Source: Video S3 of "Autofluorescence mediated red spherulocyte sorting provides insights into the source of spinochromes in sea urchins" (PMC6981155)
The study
The authors take coelomic fluid from adult green sea urchins (Strongylocentrotus droebachiensis), enrich it for red spherule cells (pigmented immune cells) and colourless spherule cells, film the live cells by light microscopy, and test ways of isolating the red cells and profiling their pigment compounds.

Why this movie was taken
It is part of the description of how the cells' optical properties behave over time under illumination. No dye or antibody is described for the imaging, so the fluorescence panel records the cells' own light. Left: fluorescence, shown in red (probably the orange channel, excitation 543.5/25 nm, emission 593/36 nm; the movie itself does not say). Right: brightfield of the same field; before prolonged imaging, pigmented red spherule cells look dark and colourless cells look pale. Widefield deconvolution microscope, 60x oil objective. The methods give about 2.6 s between time-lapse images, but the interval and total time of this movie are not stated. No clock is printed. Scale bar 5 µm.

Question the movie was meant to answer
How do the fluorescence and the brightfield appearance of these cells behave during continuous imaging, and is there any relation between the two?

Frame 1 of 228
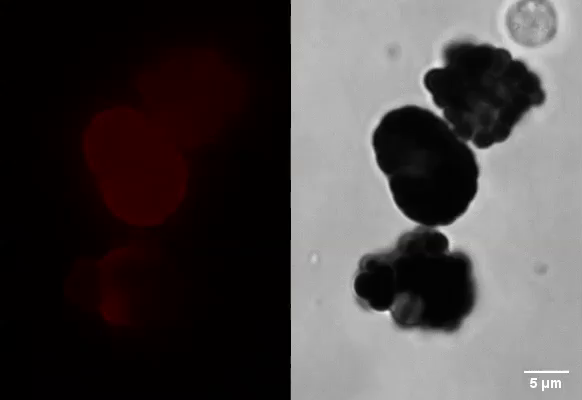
These are immune cells from the sea urchin's body cavity, mostly red spherule cells packed with pigment-filled spherules. In other work, the pigments are polyhydroxylated naphthoquinones such as echinochrome A, which are redox-active, bind iron and are released at wounds or infections to restrain microbes. The movie asks what sustained light does to this store: the same molecules may absorb light, fluoresce weakly and be altered by the light they absorb.

At the start the pigment load appears intact. Three cells or cell clusters absorb so strongly that they look almost black in brightfield, while the small round cell beside the uppermost one is pale and shows no detectable autofluorescence. The middle cell, about 13 µm long, is smooth and two-lobed; its neighbours are lumpy, with individual spherules bulging at their margins.

Autofluorescence is faint despite the dense pigment, probably because concentrated pigment quenches itself or absorbs the exciting and emitted light. Fittingly, in the lowest cell the strongest glow lies along one side and includes a paler, less absorbing patch. That patch could be a spherule that has already lost pigment or a colourless compartment. The uppermost cell's diffuse glow is partly defocus, so its brightness is not directly comparable.

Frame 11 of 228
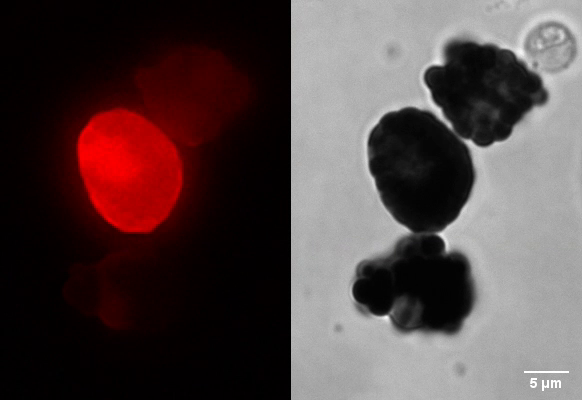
The middle red spherule cell has changed state on its own. Its autofluorescence rises more than fivefold, mostly in even increments but with one abrupt step at frame 8, until it far outshines both neighbours. Under the same light the uppermost cell only about doubles and the lowest gains little, so a stronger lamp cannot explain the rise. Light exposure may still be the trigger, with this cell crossing a threshold first.

The cell changes shape as it brightens: its notch fills early to give a scalloped ovoid, then at the abrupt step the outline becomes smoother and tilts. That favours one deformable cell over two joined ones, and could reflect active cortical remodelling or early loss of cortical control.

In brightfield the cell stays very dark, but from that step the glow is strongest over a slightly paler, bounded area. So fluorescence is rising before most absorbance is lost, and may be easiest to see where little pigment blocks it. Pigment may be photo-oxidising into a more emissive form, or becoming less quenched as it dilutes or leaks from spherules into cytoplasm; these frames cannot separate the two. The pale cell shifts and its inner vesicles rearrange, yet it remains non-fluorescent, consistent with pigment as the source.

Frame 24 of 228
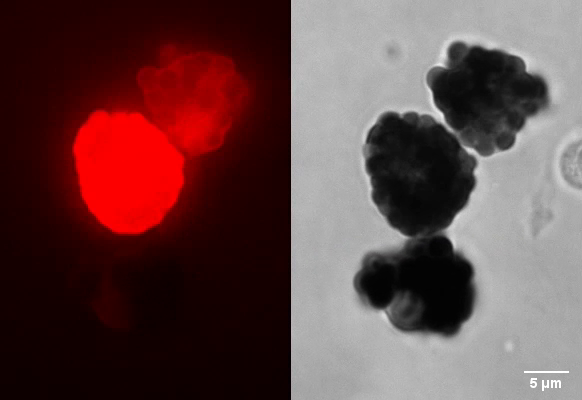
The middle red spherule cell breaks open. It brightens until the signal saturates, hiding any later rise; then, in the last frame interval, its smooth outline collapses into bulging, partly paler spherules and faint light appears across the whole field. That haze rises about sixfold even at the far edges of the field and is stronger near this cell and its upper neighbour. Glare is an unlikely source, because the cell was just as saturated one frame earlier without it. The plasma membrane has probably ruptured and spilled soluble emitter into the medium, letting the slack envelope fall back onto the spherules.

The uppermost cell is now brightening too, so this is a change each cell reaches on its own schedule. Its autofluorescence stays low at first, then climbs while its spherules become more translucent, especially at the end facing the middle cell. Many spherules show as dim discs outlined by brighter rims. The emitter there seems to lie in the cytoplasm between them or on their membranes, which favours pigment leaking from spherules, although photochemical conversion could contribute. Some glow may spill over from the neighbour, and sharper focus helps reveal the pattern.

The lowest cell remains dark and dim, and the drifting pale cell remains non-fluorescent.

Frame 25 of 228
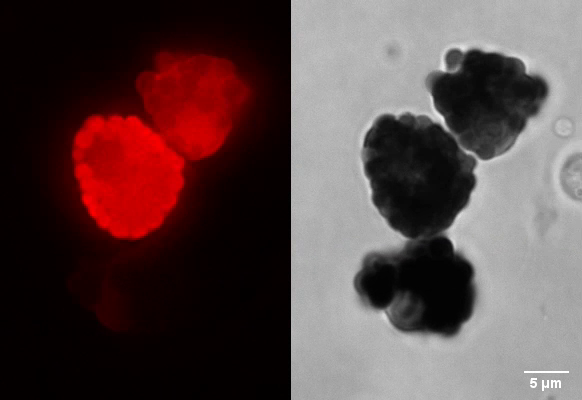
The ruptured middle red spherule cell loses its soluble emitter: in one frame interval it falls out of saturation, and the haze across the field nearly clears as the escaped fraction disperses. The uppermost cell stays bright, so a uniform drop in exposure or display gain is not the cause. The middle cell stays as dark in brightfield, so it has lost emission without obvious bulk pigment loss. What escaped was probably a small, strongly emitting dissolved fraction, while most of the store stays inside spherules that outlast the plasma membrane; some bleaching could add to the loss.

With saturation gone, the marginal spherules appear as bright, filled bodies, so emission is not confined to cytoplasm or membranes. A dimmer internal patch lies roughly where the glow was strongest earlier, so a pigment-poor compartment that had filled with dissolved emitter, perhaps the nucleus, fits better than dense pigment.

The uppermost cell's end facing its neighbour smooths into a dome as its spherule pattern blurs, suggesting swelling, rearrangement or spherule breakdown. This resembles the middle cell's rounding before it brightened most. The lowest cell remains dark and dim.

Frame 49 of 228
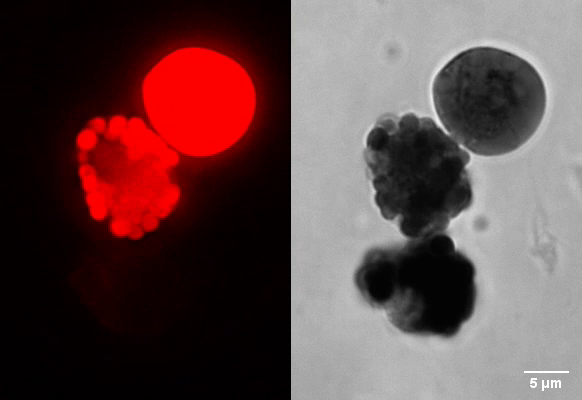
Most of the uppermost red spherule cell's spherules have lost their separate compartments, probably emptying into one mixed interior while the plasma membrane still holds. They first stand out as dim discs in brightening cytoplasm, then vanish as fluorescence saturates. Over the same steps the lumpy cell smooths into a sphere about 12.5 µm across. Released solutes or ion entry could draw in water, with cortical failure allowing the rounding; its volume gain is unmeasured. In brightfield it turns from near-black to even grey with dark granular remnants, so absorbance falls as emission climbs. That fits dequenching by dilution, perhaps with photo-oxidation; less scattering from spherules may also lighten it.

The middle cell, its membrane already broken, takes another course: its dimmer round patch holds a nearly steady glow while the marginal spherules brighten to saturation and become more translucent. Emission can therefore rise inside spherules that still keep their own outlines, so leakage is not required; swelling that dilutes the pigment or photochemical conversion could do it. The cell as a whole is paler, so its bulk absorbance does fall, but after its fluorescence peak. The lowest cell stays dark, its faint glow weakening.

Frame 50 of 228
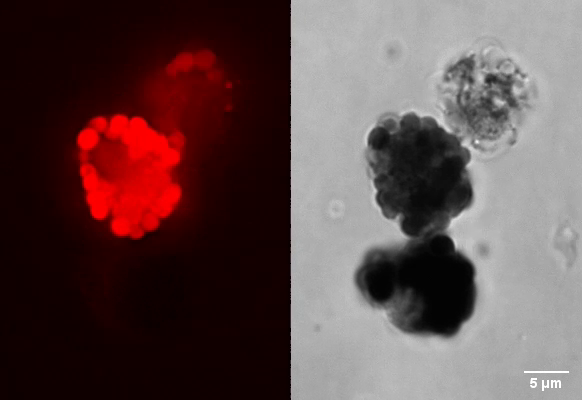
The uppermost red spherule cell bursts. Within one frame interval its fluorescence collapses and its smooth grey disc becomes a ragged, nearly clear remnant. Bleaching alone would not remove emission, even absorbance and the cell boundary together, so the membrane probably ruptured, perhaps after osmotic swelling, and let the dissolved contents out. A faint, nearly even haze appears across the whole field in the same image although the brightest source has gone. The neighbours' own light does not scale up with it, so this is escaped pigment spreading through the medium rather than a display change, as when the middle cell broke open. Much of the pigment must therefore have been mobile in the cell interior, which strengthens the case for leakage from spherules before the burst.

Dark granular material stays behind with little glow, perhaps aggregated pigment or nuclear and cytoskeletal residue. Pale vesicles and a few weakly fluorescent spherules persist at the rim, hidden until now by saturation. The middle cell keeps its bright spherules and the lowest stays dark, so the neighbours show no immediate response.

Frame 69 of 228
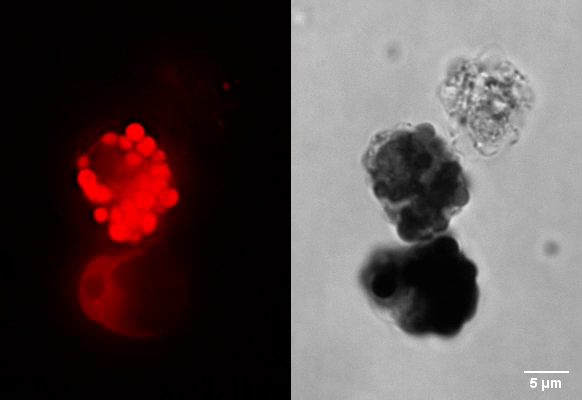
The lowest red spherule cell makes its first release: its autofluorescence stays faint until the final frame interval, then jumps severalfold, while most of the cell remains black in brightfield. The glow fills the paler side and surrounds a dark, spherule-like body that itself emits little. As in the uppermost cell, emission therefore appears around dense pigment first, probably as pigment leaks into cytoplasm. Bulk pigment may also hide emission elsewhere.

The middle cell loses spherules singly or in small groups, beginning with a dark one at its upper margin. At frames 54 and 57-58 part of the cell flares to saturation for one or two images and then falls back, and paler gaps open among its spherules in brightfield. Some spherules lose glow and absorbance together, leaving pale outlines, while neighbours under the same light stay bright. That favours abrupt emptying, with a brief bright cloud, over uniform bleaching. Its dim round interior is greyer than the remaining spherule clumps; it is perhaps the nucleus.

The burst cell's remnant clears further and its rim spherules soon fade, so some of the dark residue was probably soluble pigment. The field haze drops within one frame interval and then fades away, as expected for dispersal.

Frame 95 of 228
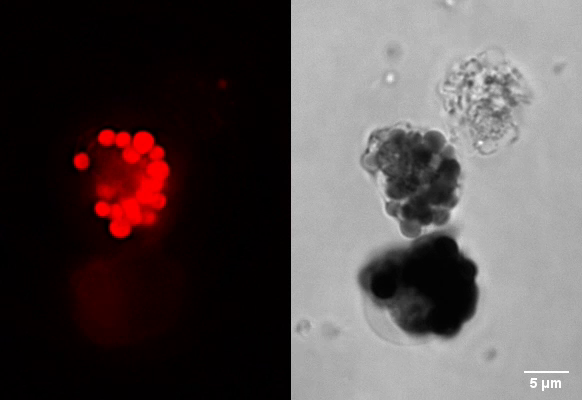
The lowest red spherule cell releases once more and then fades. Three frame intervals after its first flash its glow steps up again by about half, then declines smoothly to roughly a quarter of that peak, while a clear blister lifts from its paler side and enlarges by more than 1 µm. The plasma membrane has probably separated from a weakened cortex, letting water fill the gap. The blister lacks obvious absorbing pigment, and the bulk stays black, so the releases involved only a small fraction of the store. That fraction probably leaked out or bleached; dilution into the blister could add to the dimming. A slight upturn in the last image may be the start of another release.

The middle cell keeps losing spherules singly or in small groups. At frames 75 and 77 its lower end flares for one image each time, and very dark pigment there turns paler at the same moments, so dense, dim pigment brightens as it disperses and then escapes. Spherules then go along the side away from the burst cell, and one at its top, each between nearby time points while adjacent spherules stay bright. The survivors are becoming greyer and more translucent yet still fluoresce strongly, so they lose absorbance without a matching loss of emission. Inside a spherule, dilution by swelling or photochemical conversion could do this; one upper spherule appears to enlarge, hinting at swelling.

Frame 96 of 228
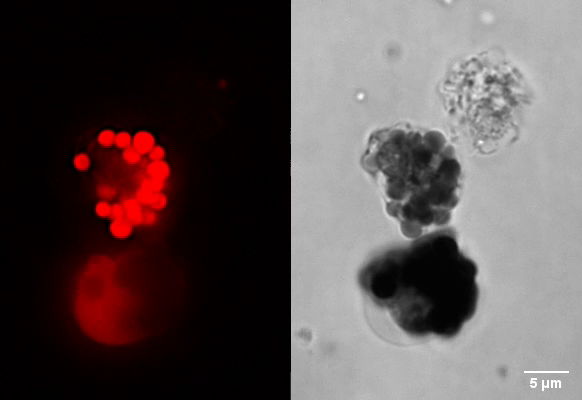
The lowest red spherule cell makes its third and so far largest release: within one frame interval its paler side goes from barely visible to clearly fluorescent, while the middle cell's spherules stay unchanged under the same light. The likeliest cause is a spherule suddenly emptying into the cytoplasm, where a small molecule could spread across several micrometres within a frame interval. The emptied spherule is not identifiable, perhaps because the black bulk hides it; sudden photochemical conversion of pigment already in the cytoplasm remains possible.

The glow reaches the blister's smooth outer edge, so the blister is probably open to the cytoplasm and its membrane is still holding the emitter. The blister stays clear in brightfield, showing that this fluorescence needs very little absorbing pigment. The dark spherule on the paler side again appears as a dim disc, so it probably remains sealed, its dense pigment quenched or self-absorbing. This cell seems to release its store in pulses, each of which may fade by leakage or bleaching.

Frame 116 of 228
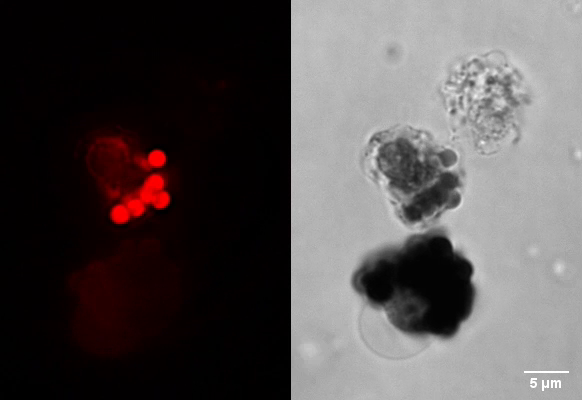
The middle red spherule cell is now emptying most of its remaining store, still spherule by spherule. Roughly two-thirds of its bright spherules vanish, leaving about six on the side away from its round interior body. Where spherules have just gone, a diffuse glow lingers briefly and then fades, which supports release into the surrounding cytoplasm followed by leakage or bleaching, although defocused spherules could add to it. The survivors remain saturated, so gradual dimming would be hidden. One survivor is a translucent grey disc yet glows as strongly as darker ones, so emission does not track absorbance.

The round body now stands out as a granular grey mass with a faintly fluorescent rim. If it is the nucleus, released pigment may have bound its envelope and contents; loss of glare also helps reveal the rim.

The lowest cell's third pulse decays smoothly to about a quarter of its peak, while its clear blister keeps enlarging, by roughly 1 µm, and the bulk stays black. Leakage, bleaching and dilution into the blister all remain possible; no new pulse is evident.

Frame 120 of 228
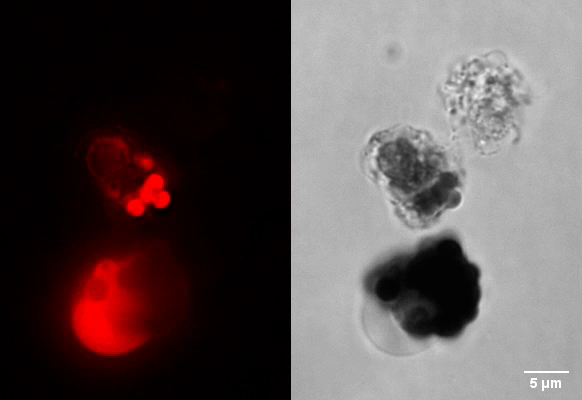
The lowest red spherule cell releases pigment into its cytoplasm in two further steps. Its glow jumps within one frame interval, declines slightly, then jumps higher, filling the clear blister to its edge. A dark lobe on its paler shoulder becomes indistinct at the first jump and the shoulder later greys, so spherules there are candidate sources, though the cell also shifts. The neighbouring dark spherule still shows as a dim disc and has probably stayed sealed.

The middle cell loses two more spherules one after the other, each turning from dark or grey to pale as its emission goes. The first to go, at its lower end, leaves a diffuse cloud wider than the spherule, the clearest view yet of a single one emptying; the cloud is almost gone one frame later. The lowest cell's glow outlasts it under the same light, so bleaching alone is a poor explanation. The middle cell, its membrane already ruptured, cannot hold what its spherules release, while the blister membrane still retains the emitter.

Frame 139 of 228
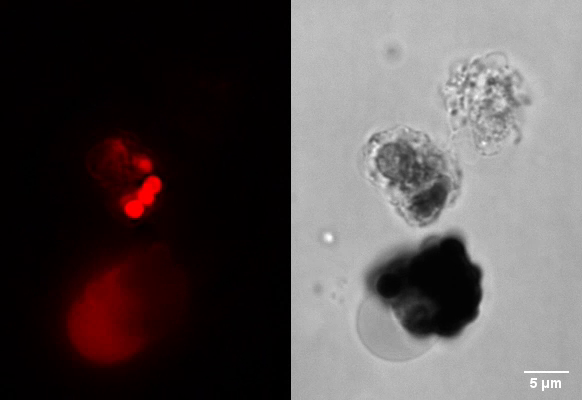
The lowest red spherule cell is losing the emitter it last released, but slowly, which fits a blister membrane that is still largely closed. Its glow declines over many frames while the clear blister expands by roughly 0.7 µm on its free side, consistent with continued water entry. The fade looks larger than that expansion would produce, so slow leakage or photobleaching probably adds to dilution. The blister's interior now looks faintly greyer than the medium, perhaps from retained pigment that absorbs but no longer emits well. A slight final upturn in glow may be a small new release. The black bulk and the dark sealed spherule persist.

The middle cell empties more abruptly. Its outer cluster flares and blurs together, then its outermost spherule vanishes from fluorescence, and dark bodies at that margin clear in brightfield. This again fits release followed by rapid escape. The remaining spherules then stay bright and stable, while the granular round body's rim fades.

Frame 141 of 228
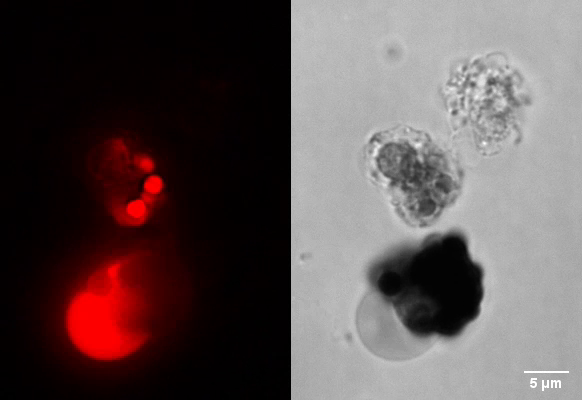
The lowest red spherule cell makes its largest release so far. Its glow rises sharply over two successive frame intervals until the clear blister saturates, which suggests at least two spherules emptying or one prolonged release. The slight upturn noted before may have been its start. The blister keeps its size and smooth edge, so its membrane is still holding the emitter. The dark spherule stays a dim disc, with a bright strip of probable cytoplasm between it and the black bulk. That bulk shows no obvious loss, so the source spherules are probably hidden within it.

The middle cell empties too. The central spherule of its bright row nearly disappears, then a dark body beside the row clears as a diffuse glow appears around the end spherule. Pigment that was dense and dim probably became emissive as it dispersed. The two brightest survivors are now distinct grey, translucent discs. The near-coincidence between cells may be chance.

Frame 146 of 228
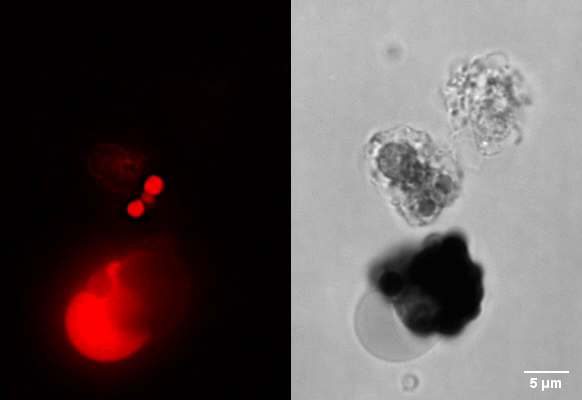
The middle red spherule cell clears its latest release almost at once, while the lowest cell holds most of its own. Around the middle cell's end spherule, the diffuse glow vanishes within one frame interval. The spherule nearest the round body fades over two intervals, and grey material there clears in brightfield, so another store has probably emptied. Most of the haze over the round body goes too, but a faint granular signal and rim persist, consistent with a small bound fraction left after the soluble emitter escapes.

Two spherules stay bright and sharply bounded, with a steady dim body between them. That body is probably a partly emptied or defocused spherule, though its neighbours' light could contribute.

The lowest cell's blister stays saturated at its core, but the saturated area shrinks by nearly a third, so it is slowly losing emission by leakage, bleaching or dilution as it swells very slightly. Its interior looks more evenly grey than the medium, so its membrane probably retains absorbing as well as emitting pigment. A faint fluorescent contour follows the far side of the black bulk, suggesting that emitter also reaches a thin peripheral layer of cytoplasm or the membrane there.

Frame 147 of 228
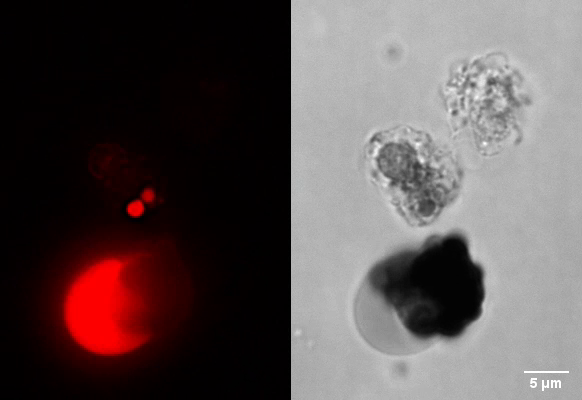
The lowest red spherule cell finally empties the dark spherule that had stayed sealed through every earlier pulse. Within one frame interval its black disc is replaced by diffuse grey in brightfield, and the dim disc in the fluorescence fills to saturation. Pigment that was dense and barely emissive probably became bright as it dispersed, the clearest case yet for relief of quenching or self-absorption, although surrounding emitter filling the vacated space contributes.

The blister now runs in one smooth arc over the shoulder where the spherule sat, while its far edge draws back slightly. The membrane has probably peeled from the cortex there, letting blister fluid redistribute without rupture, since the emitter stays inside.

The middle cell loses one of its two brightest spherules, together with its translucent grey disc, and no cloud remains, again suggesting a leaky membrane. The dim body beside it persists, so its light was not just spillover. That both cells empty in the same interval may still be chance.

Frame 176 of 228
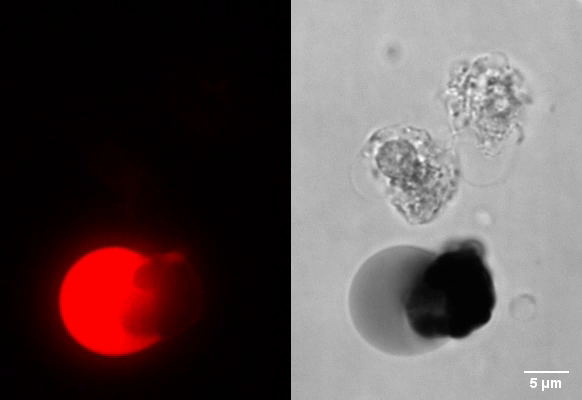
The lowest red spherule cell is dissolving part of its black pigment store into the blister, and the membrane still holds most of it. The release is stepwise: the saturated area jumps at frames 153 and 157 and through 164-167, shrinking slightly between the first steps as emitter leaks, bleaches or dilutes. The grey shoulder disappears as the blister deepens from pale to even grey, so absorbing pigment has moved from spherules into solution. The blister enlarges toward a full sphere, probably by continued water entry, and the remaining bulk is compacted and pushed aside. This resembles the uppermost cell's grey, rounded state before its burst, but much of the store here remains packed. A small lobe on the bulk's far shoulder lights up in one interval, together with a blister step, then partly fades, suggesting local release into a separate pocket.

The middle cell loses its last bright spherules: the brighter one with a brief adjacent cloud, while the dim body brightens slowly for about 20 frames and then vanishes in a single interval. Its round body pales, leaving a nearly non-emitting remnant. Thin, clear membrane blisters now border this cell and the burst remnant; unlike the lowest cell's, they retain no detectable pigment.

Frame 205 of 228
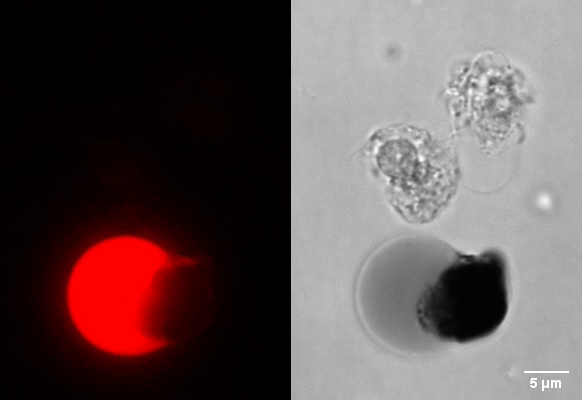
The lowest red spherule cell keeps feeding pigment from its packed store into the blister, which swells from about 12.4 to 13.5 µm across without bursting. A sphere growing that much gains roughly a quarter in volume, yet it ends only slightly paler, so fresh pigment is probably offsetting dilution; released solutes may be drawing the water in.

The main source is now visible, and it empties abruptly. The spherules facing the blister hold for most of the interval, then at frame 199 clear within one frame interval, leaving pale granular residue where dark lobes projected, while saturated fluorescence advances into their place and the blister briefly darkens before easing back. Similar residue appears a little earlier at the junction with the far shoulder. The store thus erodes from its exposed face in discrete losses, its compact core still black and dim, though shifting of the bulk could contribute.

The middle cell's thin blister disappears, leaving a fine strand, so that membrane probably collapsed or tore. The burst remnant's clear blister persists and enlarges slightly: even a membrane emptied of pigment can still be lifted by fluid.

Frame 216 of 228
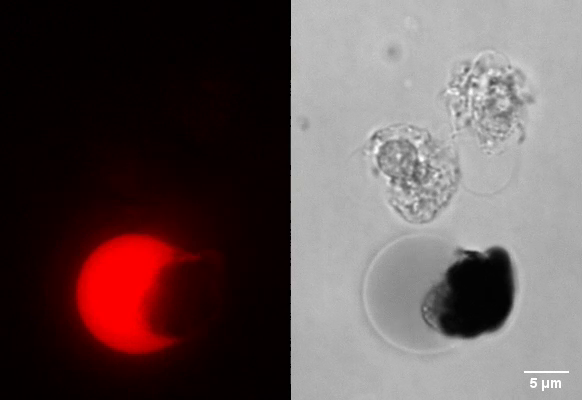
The lowest red spherule cell is now losing pigment from its blister faster than the packed store replaces it, and at the end its membrane begins to open. For about ten frames the blister stays near 13.3 µm across while its absorbance falls by roughly 30% and its fluorescence drops gradually out of saturation, most visibly toward the edge. With no measurable swelling, dilution by water cannot account for this, and because absorbance and emission fall together, it is not the dequenching that made earlier releases brighten. Slow leakage or photobleaching inside an intact membrane would both fit.

The last frame interval favours leakage. Absorbance drops by a further quarter at once, and haze rises across the whole field, most strongly around this cell, while the blister remains round and smooth. Bleaching would not light up the medium, so pigment is probably escaping through a small opening.

The store still erodes at its exposed face, where the translucent granular residue widens, while most of the core stays black and dim; sharper focus exaggerates its lobes. The two emptied cells do not visibly change, and their clear membrane remnants persist.

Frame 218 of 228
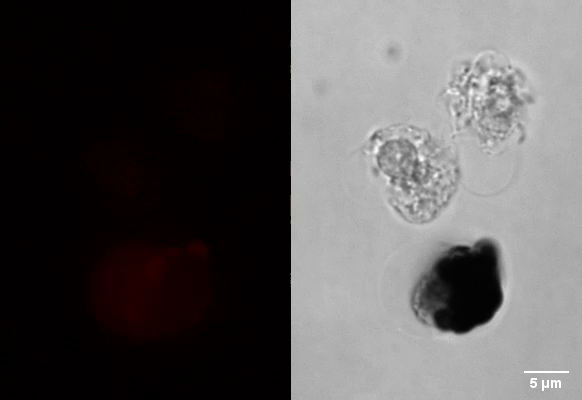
The lowest red spherule cell's blister membrane gives way, and most of the dissolved pigment escapes. Within one frame interval its even grey turns almost as clear as the medium and its fluorescence collapses from near saturation; one interval later only a dim trace remains. Meanwhile the blister shrinks from about 13.3 to 11.3 µm across, roughly 40% of a sphere's volume, so fluid left with the pigment; bleaching alone cannot explain that. Its thin, round outline persists, unlike the uppermost cell's ragged burst, so a pore or small tear probably vented the pressure. The slow leak inferred earlier may have been the start of this failure.

The black store stays packed and is drawn toward the blister as the envelope contracts, so many spherules survive loss of the membrane seal. A small far-shoulder lobe and nearby strip stay dimly fluorescent, perhaps as separate or membrane-bound pigment. Very faint signal over the emptied cells could be bound escaped pigment, or simply be easier to see without glare.

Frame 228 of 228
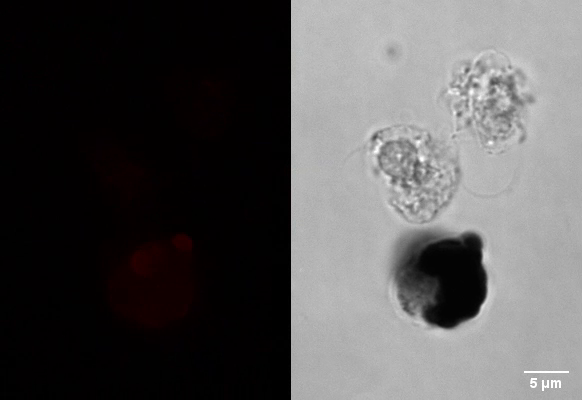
The lowest red spherule cell's vented envelope collapses onto its remaining pigment store. Most of this happens within the first few frames: the separate blister disappears and the fluorescent silhouette narrows from about 14 to 10 µm, then barely changes. Lost pressure and recoil of the membrane or cortex probably draw the store about 2 µm toward the former blister.

The store stays black and dim, while the soluble glow drops to a weak residue. The far-shoulder lobe and a rounded body facing the middle cell remain brighter, probably as small closed pockets. A blurred grey mass emerges along that shoulder; it could be spherules tilted out of focus or newly pocketed pigment. The two emptied cells barely change.

Overall, packed pigment absorbs strongly but emits little, dispersal usually brightens it before it has cleared, and escape removes both signals. Each cell follows its own schedule. Light is a plausible trigger, but without an unilluminated control this movie cannot establish it.

